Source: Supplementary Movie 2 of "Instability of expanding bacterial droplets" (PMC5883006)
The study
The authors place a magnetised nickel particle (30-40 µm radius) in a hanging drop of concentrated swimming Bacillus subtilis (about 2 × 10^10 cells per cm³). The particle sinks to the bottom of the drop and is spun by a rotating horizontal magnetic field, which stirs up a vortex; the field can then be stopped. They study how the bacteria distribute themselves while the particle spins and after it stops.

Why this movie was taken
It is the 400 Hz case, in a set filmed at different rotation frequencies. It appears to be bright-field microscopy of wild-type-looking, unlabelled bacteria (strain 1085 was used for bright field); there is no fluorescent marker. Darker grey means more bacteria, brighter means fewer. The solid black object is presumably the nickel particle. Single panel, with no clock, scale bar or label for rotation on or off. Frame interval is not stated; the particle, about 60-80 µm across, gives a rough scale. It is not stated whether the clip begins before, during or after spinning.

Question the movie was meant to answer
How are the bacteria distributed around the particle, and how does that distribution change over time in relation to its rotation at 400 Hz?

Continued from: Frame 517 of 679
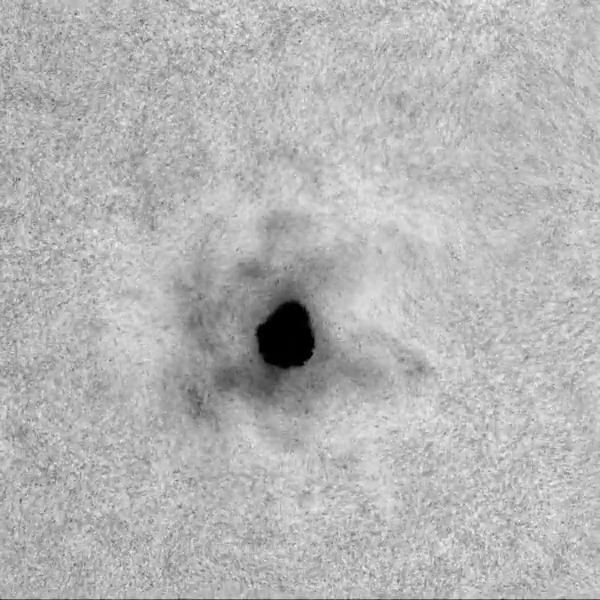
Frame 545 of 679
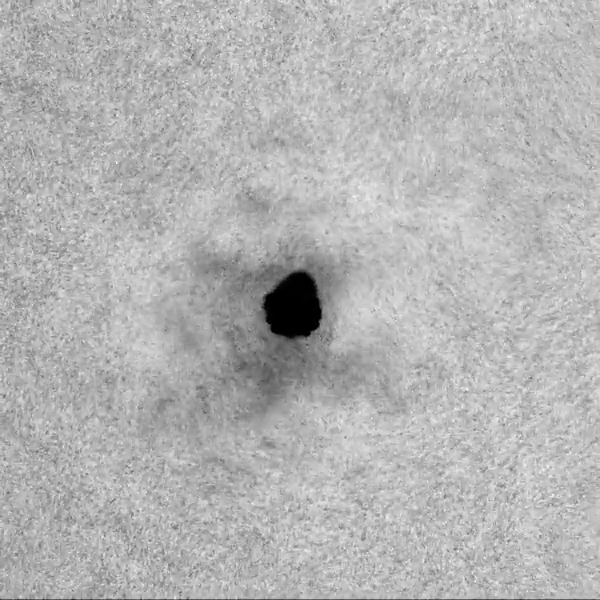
The released bacteria keep mixing toward an even suspension, more slowly and with gentler contrasts than during the first plume burst. The particle, still in one orientation and so at rest, drifts about one radius, while the densest remnant stays roughly where it was and is left trailing behind. This supports the view that those cells are not held at the particle's surface, although a faint halo persists on its leading side.

Collective motion has not ended. A small knot in the remnant tightens through frames 526-536, then dissolves by 540-545, and two faint patches ahead of the particle move outward as they weaken. Local swirls probably still fold and carry groups of cells, while independent swimming smooths the edges; as density falls, neighbours should align less strongly. The long flank plume fades into a diffuse streak.

The former rim keeps filling with resolvable cells, but pale pockets remain, notably beside the particle, so the memory of the vortex outlasts its flow.

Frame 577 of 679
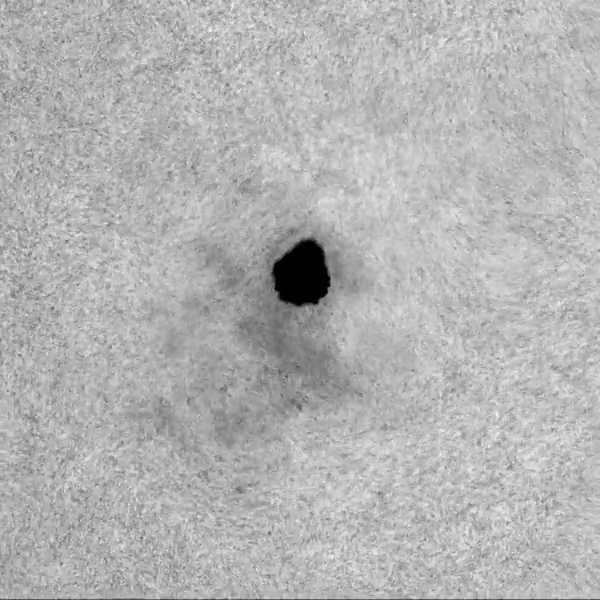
The released bacteria continue to mix toward an even suspension, with gentle local flows still reshaping what remains of the crowd. The remnant behind the particle first narrows into a trailing column, through about frame 561, then becomes a broader, slanted and paler band by frames 572-577. The particle's drift could have drawn out the column by dragging fluid along, but the slant does not follow its path, so weak collective swirls probably turned the band. Swimming across its edges would account for much of the fading, although cells could also be spreading in depth.

The particle keeps its orientation and drifts about one more radius. A faint patch that was on its leading side stays nearly in place and ends up beside it, indicating that the remaining halo is mostly cells in the fluid, not cells bound to its surface. The pale pocket at this flank partly fills, while paler fluid persists ahead, so recovery remains uneven.

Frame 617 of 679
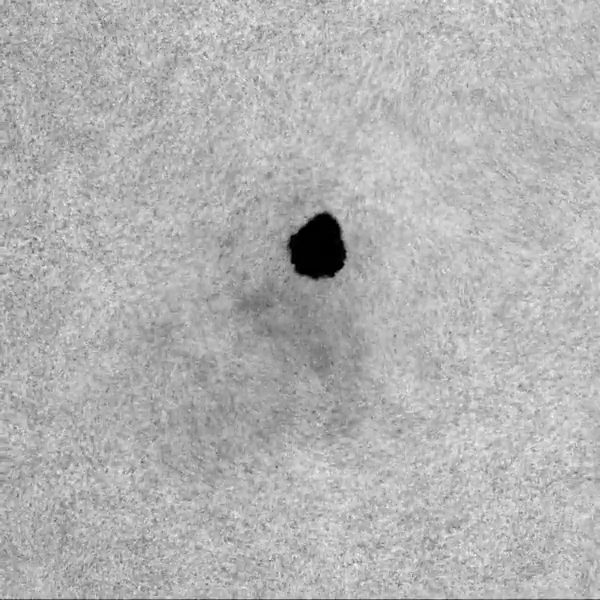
The bacteria are approaching an even suspension, but weak local flows still gather small groups while the crowd as a whole dilutes. The slanted remnant behind the particle broadens and pales through about frame 597. Faint knots then appear near its two ends by frames 604-610, and both soften by 617. Independent swimming alone should not re-concentrate cells, so small swirls probably still fold the band, although these knots are much weaker than the earlier ones and cells tilting or stacking in depth could also darken them. That fits collective motion losing strength as crowding falls.

The resting particle drifts about one more radius, leaving the remnant behind. The faint patches on its two flanks largely fade by about frame 597, so little of its halo is left. Farther back, the old plume patches merge into a broad, grainy haze, and the paler fluid ahead is less distinct. Swimming probably now does much of this smoothing, yet the distribution is still lopsided.

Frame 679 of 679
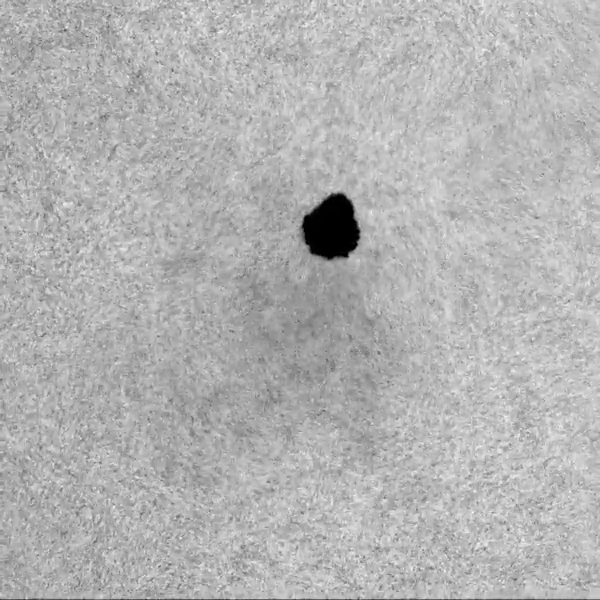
The released bacteria have lost their plumes and knots but are not yet evenly spread: what remains of the crowd is a broad haze behind the particle. The two knots at the ends of the slanted band do not tighten again: one fades by about frame 648 while the band loses its shape. A weak darker patch nearer the particle, at about frames 635-660, then dissolves, so gentle swirls may still shift groups of cells. Smoothing now outpaces any re-gathering, as expected if independent swimming dominates once crowding falls, although spreading in depth could contribute.

The resting particle drifts another 0.8 radii or so and the haze stays behind, with almost no halo left, so the cells are not bound to its surface. The grainy texture resembles that before spinning, but the densest part of the haze is still up to about 17% darker than the suspension was there before spinning, compared with local variation of about 5% then. The accumulation therefore needed continued rotation and is reversing, with mixing well short of complete when the clip ends.

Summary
Dense *Bacillus subtilis* swim in random directions until a spinning nickel particle imposes a vortex. Shear probably reorients the rods, hindering their escape, while secondary circulation may carry them inward; the movie shows neither directly. Cells start nearly evenly spread. Spinning begins between frames 51 and 53, a dense ring inside a generally darkened zone appears by frame 71, and by frame 87 it is replaced by a dense disc inside a cell-poor rim. The disc darkens at a steady radius of about three and a half particle radii while the rim widens, suggesting that the rim supplies part, but not all, of its cells. At frames 221-223 the particle lurches and the vortex weakens without stopping; by frame 265 the disc has contracted to about 2.9 radii and darkened. It then changes only slowly to frame 435. The particle is at rest by frame 437, and the crowd bursts into lobes by frame 459. These fold and break up through about frame 517, then blur, leaving a broad haze behind the particle at frame 679.

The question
While the particle spins, bacteria accumulate in a disc around it, surrounded by a depleted rim; after it stops, they disperse unevenly and refill the rim. The movie answers this clearly for the projected pattern and its sequence: nearly even at frame 1, disc and rim at frame 133, a displaced but persistent pattern at frame 225, plumes breaking up at frame 479 and partial recovery at frame 679, when the haze is still up to about 17% darker than the original suspension. The other clips of the set show a smaller disc at 160 Hz, about 2.2 particle radii, which also breaks into lobes, and a thin halo at 40 Hz that fades without them, so frequency probably sets both the size of the crowd and how it disperses; one clip per frequency cannot prove this. The mechanism is only partly addressed. Depth, motility and cell paths inside the disc are not visible, there is no non-motile control, and darkness is not a calibrated density. In similar vortices at lower rates, motile cells were expelled from near the particle while dead ones stayed evenly spread (PMC4814579), so gathering at 400 Hz needs more than that effect. Times in seconds are unknown.

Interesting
First, the lurch changes the vortex itself. From frame 223 cells beyond the rim become easier to resolve, yet still streak in circles, and the disc contracts from about 3.4 to 2.9 radii without gaining total darkness. A slower flow holding the same cells closer in fits well; a change in particle height or focus is possible. Stepping the frequency down while imaging tracer beads would test it.

Second, the disc and rim recover from the lurch at different speeds. The disc closes most of its offset within two frames and is centred by about frame 233, whereas the rim stays lopsided until it is rewound at about frames 237-245. The disc may be held by flow while the rim records past depletion. I am fairly confident of the lag, less so of its cause; moving the particle at set speeds while tracking cells would help.

Third, dispersing cells briefly re-gather into knots, around frames 491-498 and 526-536. This suggests collective swirls, moderately likely, though density-driven flow or movement in depth could contribute. Velocity mapping, diluted cultures and non-motile mutants mixed with swimmers would separate these.

